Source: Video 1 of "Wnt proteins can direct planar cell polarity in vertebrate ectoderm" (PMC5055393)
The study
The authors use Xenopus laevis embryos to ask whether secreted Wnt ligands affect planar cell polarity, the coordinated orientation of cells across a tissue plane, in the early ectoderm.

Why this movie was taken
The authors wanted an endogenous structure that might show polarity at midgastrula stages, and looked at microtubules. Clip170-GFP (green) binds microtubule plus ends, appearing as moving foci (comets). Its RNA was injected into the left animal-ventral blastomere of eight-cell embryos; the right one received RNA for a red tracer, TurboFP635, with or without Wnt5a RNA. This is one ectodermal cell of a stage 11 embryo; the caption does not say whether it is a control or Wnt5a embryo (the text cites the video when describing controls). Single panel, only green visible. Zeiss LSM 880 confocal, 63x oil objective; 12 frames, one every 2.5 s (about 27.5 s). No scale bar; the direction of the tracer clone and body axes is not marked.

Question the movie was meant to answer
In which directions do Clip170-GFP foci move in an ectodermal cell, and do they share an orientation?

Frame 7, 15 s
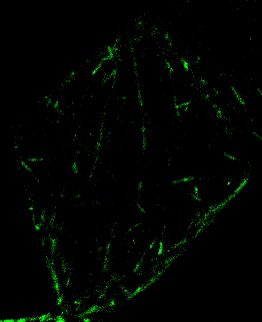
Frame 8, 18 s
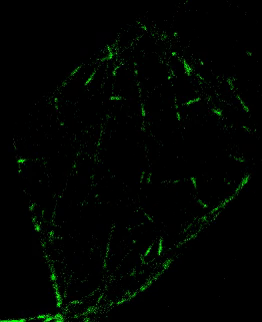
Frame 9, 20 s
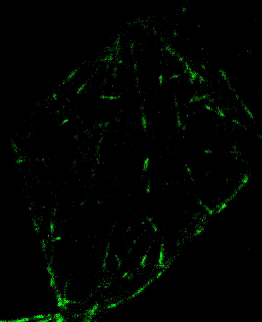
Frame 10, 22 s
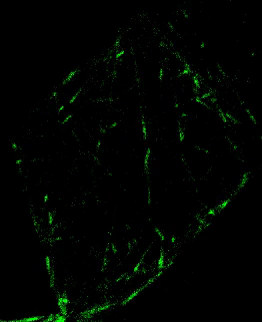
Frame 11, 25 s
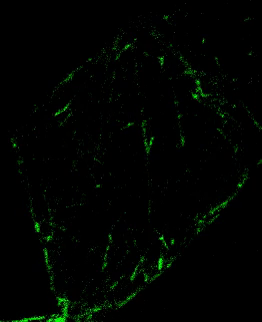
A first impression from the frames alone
Bright tips creep near the far cortex instead of stopping and releasing Clip170. Seen: a bright comet next to the far cortex moves only slightly per frame from 15 to 28 s, well below the step of the clearest interior comets, yet stays bright. A parallel neighbour also seems to slow by 22 to 25 s. By contrast, a tip at the near margin stays put and dims from 18 s. Known: in several systems CLASP and cortical complexes keep microtubule ends at the cortex without prompt catastrophe. Inference: the far cortex may support slow growth against a barrier, or a cortical region may capture tips. Side-specific dwell could break symmetry even when comet headings are mixed, so counting directions would miss it. There are few events, and a tip growing out of the focal plane would also seem slow.

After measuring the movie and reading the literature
One bright microtubule tip stalls near cell edge
In one frog embryo cell, a single glowing microtubule tip nearly stops just inside the cell edge and stays bright for the last 7.5 seconds, but its neighbour keeps normal speed, and there are too few arriving tips to show that this side of the cell treats them differently.

What is missing comes first. The claim that one side of the cell holds microtubule tips needs many cells, depth imaging, known axes, a cortex marker and a perturbation. None exists for this paper's single movie. The first reader's parallel neighbour came out against the claim.

One event is clear: 1 comet in 1 cell. The field does not drift. The comet advances 6.4, 0, 11.7, 1.1, 2.0 and 1.1 pixels per 2.5 s between frames 6 and 12. So it pauses, jumps, and nearly stalls for the last 7.5 s, within 5 pixels of the outlined edge. Its last three steps total 4.2 pixels, where every three-step run of the control comets covers 26-43. Its signal rises as the movie dims, without saturation. That is notable because Clip170 marks growing ends and should leave a stopped one (established knowledge).

The neighbour moves 8.5-10.6 pixels every step. It is 14-18 pixels from the edge when said to slow, so it also says little about the cortex. The near-margin tip does stay and dim. A second far-margin tip halts, and its signal fluctuates.

Is there a side difference? Persistent foci favour the lower right over the lower left at thresholds 60 and 80 (p=0.033 and 0.010), but not at 45 or 100 (0.21 and 0.062), and dropping two objects leaves 0.035 only at threshold 80. Foci are not independent. Counting arrivals, 3 of 4 stay on the right and 1 of 6 on the left after correcting an outline error, p about 0.19. This leans toward the idea without supporting it.

The best account is ordinary: a tip meeting something at the edge and growing slowly or intermittently. Contact is inferred. Against it, the comet also paused 14 pixels inside, and a bright focus stood at the same place in frames 1-4. Growth in depth and several merging tips remain open; the jump and the rising signal fit merging.

The paper plots only trace angles. Cortical capture, slow growth at barriers and markers persisting at the cortex are described in muscle-precursor cells, purified systems and yeast. What is left as new is the tissue, for one comet. CLASP, capture and Wnt links are untested. Low interest.

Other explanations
1) Tip turning or growing in depth near a sloping side wall. About 20%. For: single plane, margin looks like a double band. Against: growth out of the section should dim it; growth along the optical axis within the section would stay bright and is not excluded.
2) Several tips mistaken for one. About 20%. For: 0 then 11.7 px steps, signal rising about 1.8-fold, lateral width 3 to 4 px, a second patch in frame 12. Against: same axis, continuous streak; pause then catch-up also fits one tip.
3) A fixed Clip170-rich site near (155-160,264). About 10%, compatible with the main account. For: bright focus there in frames 1-4, 3,806-5,857, falling to 632 by frame 8.
4) Side-specific dwell. Under 5% as a polarity claim from this movie. For: persistence excess at thresholds 60 and 80; 0/13 on the lower left is not above its shuffled null, while the lower right is; census 3 of 4 right v 1 of 6 left. Against: p about 0.19 for that census; difference unstable with threshold and exclusions; foci not independent; upper-left foci also exceed the null; axes unmarked; one cell.
5) Drift, bleaching, saturation: excluded. Duplicated frames: other comets move between all late frames.

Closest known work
Nearest: PMC1971230 (passages opened; Straube & Merdes 2007): in control muscle-precursor cells most microtubules reaching the cortex stop and enter a 'captured' state of short growth and shrinkage. Same: ends held near the cortex. Differs: tubulin label, cultured cells, many events. What is left as new: only the tissue (Xenopus gastrula ectoderm) and the Clip170 label, for 1 comet.
PMC6035287 (passages opened): purified microtubules at barriers stall, slide or buckle; growth slows during buckling; CLASP2 suppresses catastrophes. Stalled ends with EB3 alone were less stable, which does not by itself predict a lasting bright tip. Differs: known barrier, in vitro.
PMC4154295 (passages opened): mal3-GFP (EB1 homologue) stays at the fission yeast cell-tip cortex 0.4 +/- 0.2 min. Differs: yeast.
PMC5341938 (passages opened): shorter EB1 comets near the edge of beta-actin-depleted epithelial cells; fixed cells, no dwell.
PMC5997327 (abstract only): CLASP-dependent tethering to the plant cortex.
No Xenopus ectoderm report of side-specific dwell turned up.

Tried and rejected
Drift and bleaching as causes. Neighbour slowing: rejected by tracking. Dwell by frame shuffling: 53 chains of three or more frames against a null of 29 (radius 3 px), but overlap between consecutive frames inflates this. Persistence by side against shuffled null: all sides and the interior above null at threshold 45; at 80, lower left 0/13 and upper right 0/8 were not. Fisher figure in a check that subtracted an arbitrary count: discarded, redone in a check. Earlier control set of 21 steps included two steps of the bright comet and a mis-seeded one: replaced by 19 in a check. Earlier estimate that the tip stopped 5-8 px short was vertical: replaced by perpendicular distance, 5.0-2.8 px. My first reading that the second far-margin tip simply fades: wrong, its site rises again at frame 12. Interior pause at (176,105): partly a crossing comet, not used. Census zero for the left tip at (20,160): outline artefact, corrected. The (201,205) focus at frame 5 was a mis-seed.

